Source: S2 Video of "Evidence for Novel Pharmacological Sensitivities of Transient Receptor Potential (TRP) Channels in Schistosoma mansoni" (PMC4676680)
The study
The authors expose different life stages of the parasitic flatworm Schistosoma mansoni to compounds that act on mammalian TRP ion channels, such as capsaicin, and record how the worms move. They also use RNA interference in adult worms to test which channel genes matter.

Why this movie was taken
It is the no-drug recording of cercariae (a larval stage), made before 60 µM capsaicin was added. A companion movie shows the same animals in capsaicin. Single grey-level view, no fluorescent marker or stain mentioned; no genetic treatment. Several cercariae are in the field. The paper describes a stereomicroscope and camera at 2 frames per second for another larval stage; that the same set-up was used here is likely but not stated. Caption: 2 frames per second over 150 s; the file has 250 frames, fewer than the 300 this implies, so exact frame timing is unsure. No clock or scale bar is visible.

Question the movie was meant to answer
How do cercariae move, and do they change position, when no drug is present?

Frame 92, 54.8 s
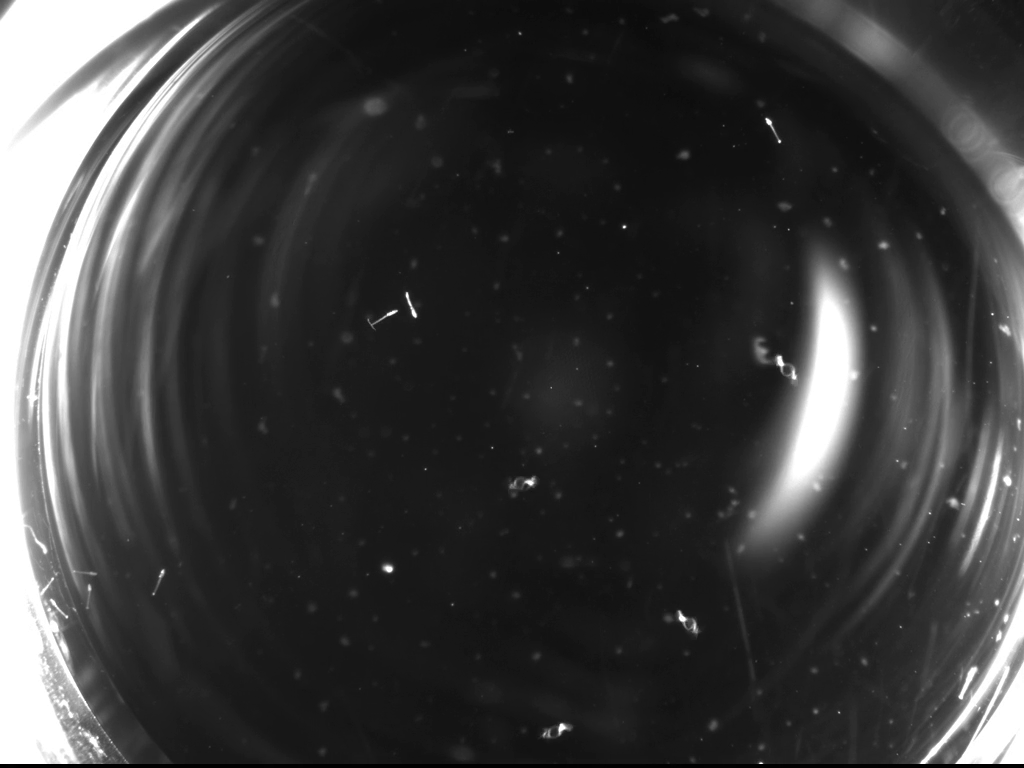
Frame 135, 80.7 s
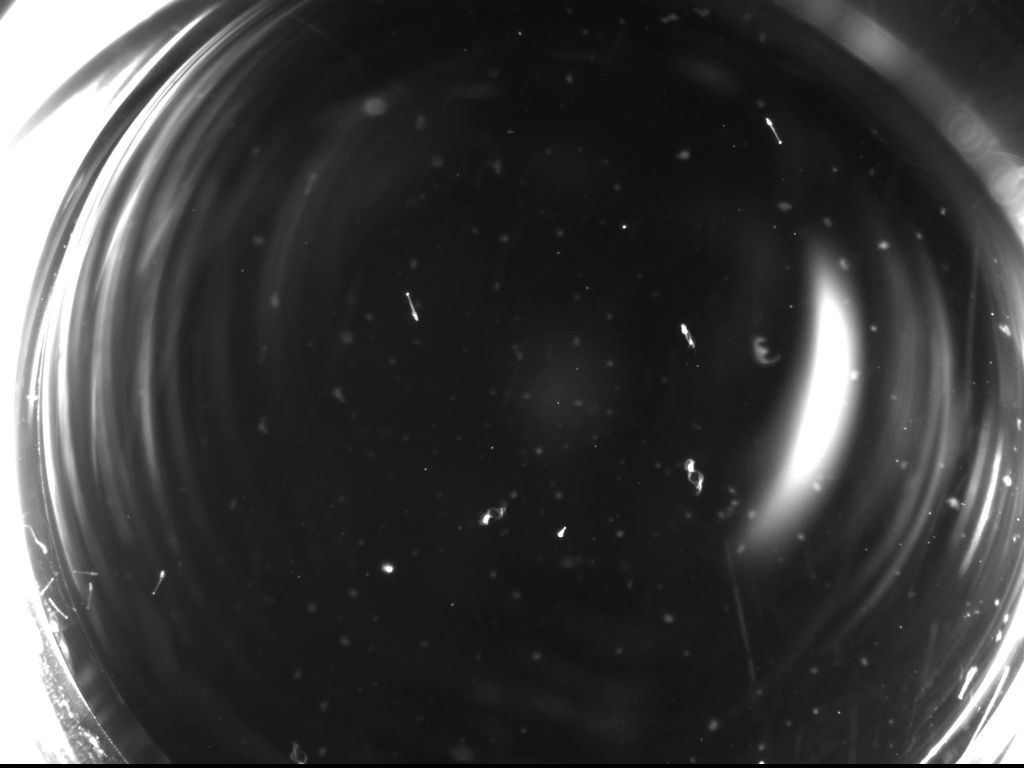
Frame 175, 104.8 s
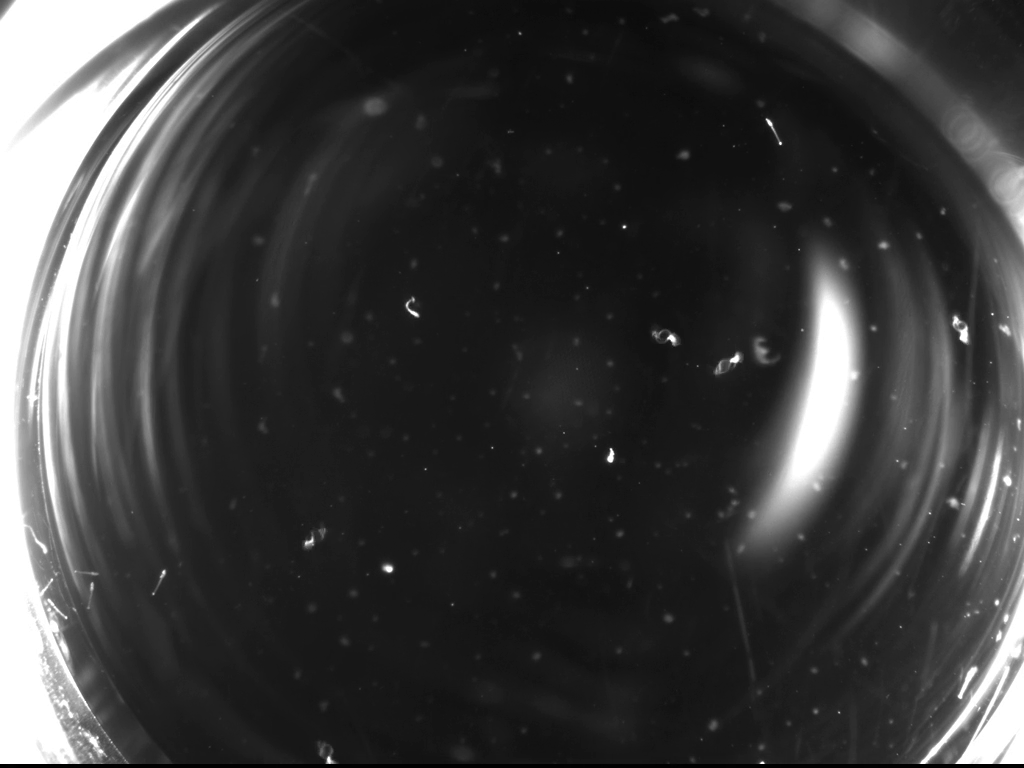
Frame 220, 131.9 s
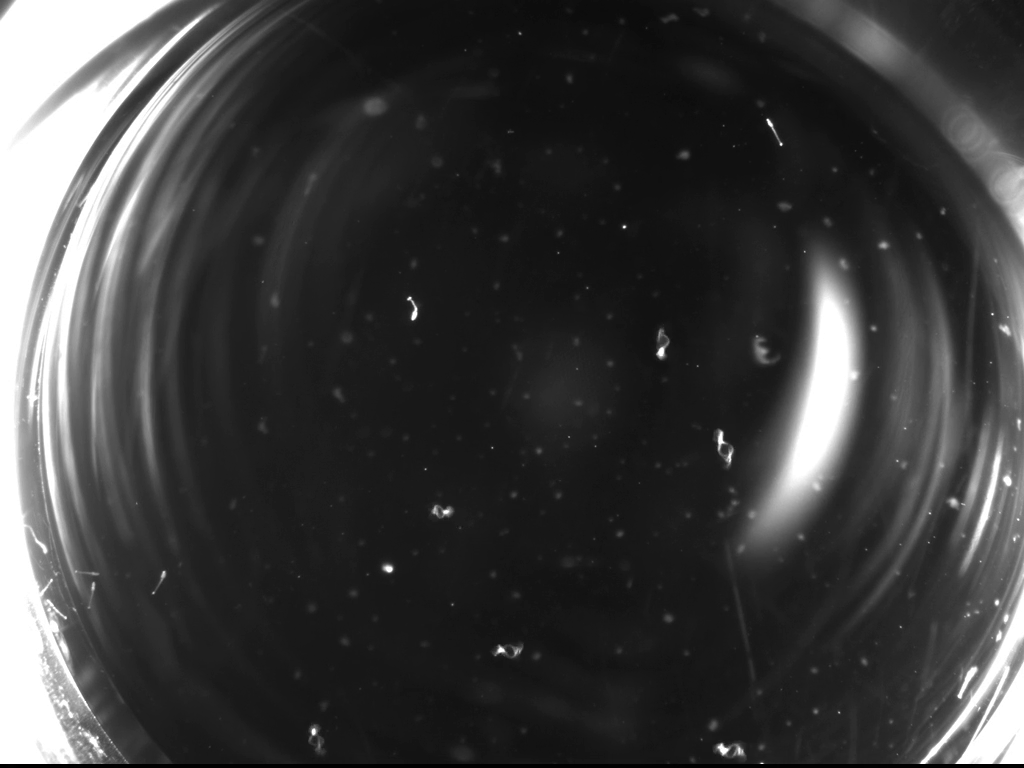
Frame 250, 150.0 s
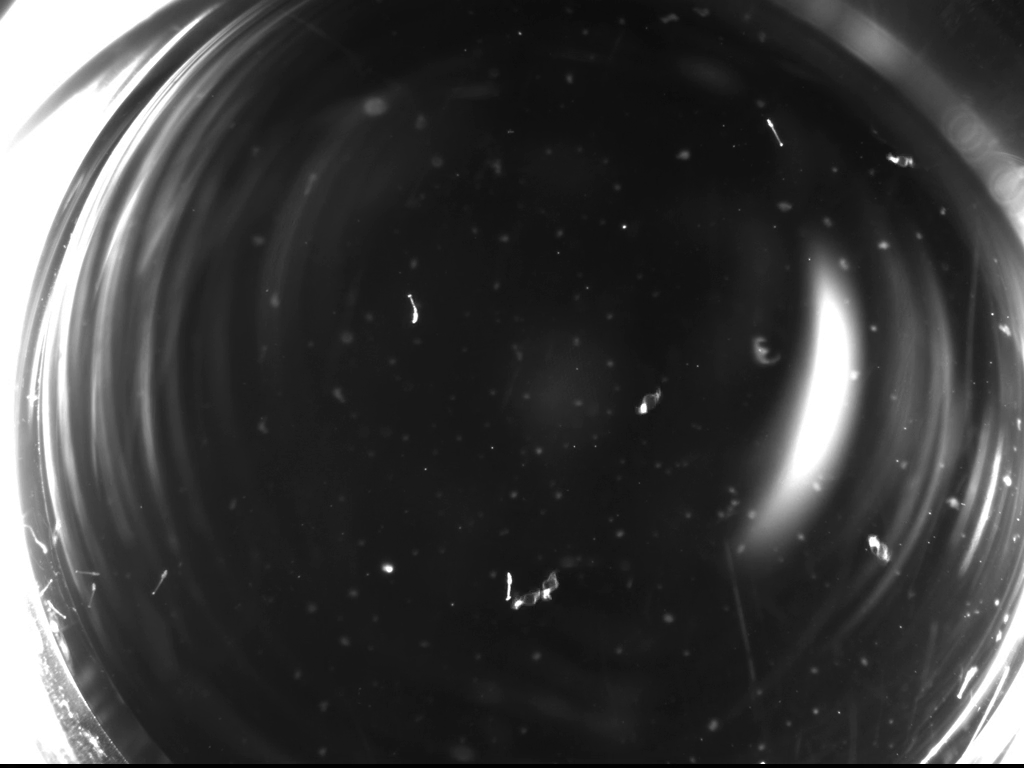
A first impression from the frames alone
Apparent body-first move, a long stay, then delayed tail flexing on the spot. Seen: the larva appeared to travel body-first about one and a half lengths. A larva then stayed at that new spot from about 54 s to the end, hooking and relaxing its tail at times between about 99 and 132 s without travelling. Known: body-first movement, attachment and slow tail curling are described (PMC2632657). What is notable is that this sequence occurs without drug and that flexing began only after about 45 s of stillness. Inference: it may have attached by sucker or secretion. In-place tail bending could be mistaken for a drug effect in the capsaicin movie.

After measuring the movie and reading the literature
Untreated larva hops body-first, rests, flexes tail
In drug-free water one resting schistosome larva appeared to make a single short body-first hop, unlike the tail-first swimmers around it, and the larva at the new spot stayed there and later bent its tail several times, all behaviours already described for this species.

Two tests come first because they limit the claim. Attachment cannot be tested here: no flow was applied and depth is unknown. Identity can be tested only in part, because an original frame is missing exactly within the move.

Cercariae of Schistosoma mansoni normally swim tail-first, pausing between bursts. The no-drug movie agrees: 382 of 385 swimmer links were tail-first and none body-first, and 26 of 27 first steps after a pause were tail-first. One resting larva seems to break this rule. It rests for 88 frames, blurs at frame 89, shifts 17 px with its body leading by frame 90, and at 91 a straight larva lies 50 px, or 1.6 lengths, from the start. A larva stays there to the end and curls its tail in frames 165-185 and weakly in 220-222.

Is it the same animal? A circling swimmer passes at that moment. Swimmers' steps nearly double after every fifth frame, 70 against 37-39 px, so about one original frame in six is missing, which explains 250 instead of 300. Allowing for this, the swimmer's predicted position and heading fit the blurred animal beside the resting one (11 px, 25 degrees). They fit the resting larva less well (21 px, 109 degrees). The position error alone is unremarkable, but a heading error that large occurs in 4% of 68 calibration cases. I put the same individual at about 80%; the rarity of body-first travel keeps a swap alive.

The proposed special sequence is weaker. The larva had already flexed once at its old place, at frame 48. Neither of two other still larvae flexed. Passing swimmers did not displace it, but curling rotated the whole animal, so sucker or secretion is unproven.

Could resting larvae mimic a drug effect? For one animal, in principle. Yet 9 of 9 chosen sites in the capsaicin movie changed shape in 53-195 of 249 frame pairs, against about 18 of 154 for this larva and none for its two still neighbours, while most untreated larvae crossed the field. The paper's contrast stands. Automatic scoring gave 23 body-first steps of 85 in capsaicin, which I did not check by eye.

The source passages and Figs 1-3 do not show this behaviour. PMC2632657 names every element and links body-first movement to attachment for rest. This is one example of known behaviour; the practical by-product is the frame-loss correction.

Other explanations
1. Identity swap: the circling swimmer arrived and stopped, and the target left. For: tail-first is near universal (382 of 385; 26 of 27 departures); the 62 px needed is a normal double step; position error 21 px is unremarkable (31% of calibration cases); the tail tip in frames 96-164 is a dot, unlike the earlier T-shaped fork. Against: heading error 109 degrees (4% of cases); continuing circle; T-shaped fork and intensity near 20,000 return by frames 190-250, as before the move, though both vary with pose. About 20%.

2. Passive sinking or drift. Against: tail-beat blur in 89-90; only slow drift at other times. About 5%.

3. An unseen turn in the missing frame. Against: body already leads in 90. About 10%, overlapping rival 1.

4. Flexing triggered by contact. Possible at frame 48. At 165-186 the nearest tracked swimmer was at least 176 px away, and at 220-222 at least 170 px, so visible contact is not the trigger there.

5. Exhausted or failing larva: not testable here.

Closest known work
Nearest: PMC2632657 (opened): same species in a small drop, no drug. Table 1 lists tail-first modes, 'body first', attached without motion, and slow tail movement or curling with the body attached. S. mansoni spent about half its time attached; body-first swimming is linked to active attachment, possibly for rest. Left as new: only one timed example, in a capsaicin control; nothing new in kind.

PMC9495596 (opened): active, mainly tail-first, and passive immobile states; body-first movement rises with two neuropeptides. Differs: drug test, no such sequence.

PMC7138324 (opened): microscopy scoring of viability called subjective; no matching behaviour in the passages read.

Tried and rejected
Duplicate frames: none. Intensity as an identity tag: rejected, as it fell to about 14,000 and rose to about 20,000 at one spot. Position-only prediction of identity: does not decide. Geodesic ends as anchor test: unreliable when curled. Correlation dips at frames 28-31, 54-55, 64-65, 201-202 are passing swimmers. A check centroids discarded. S3 direction counts: unvalidated, not used as support.

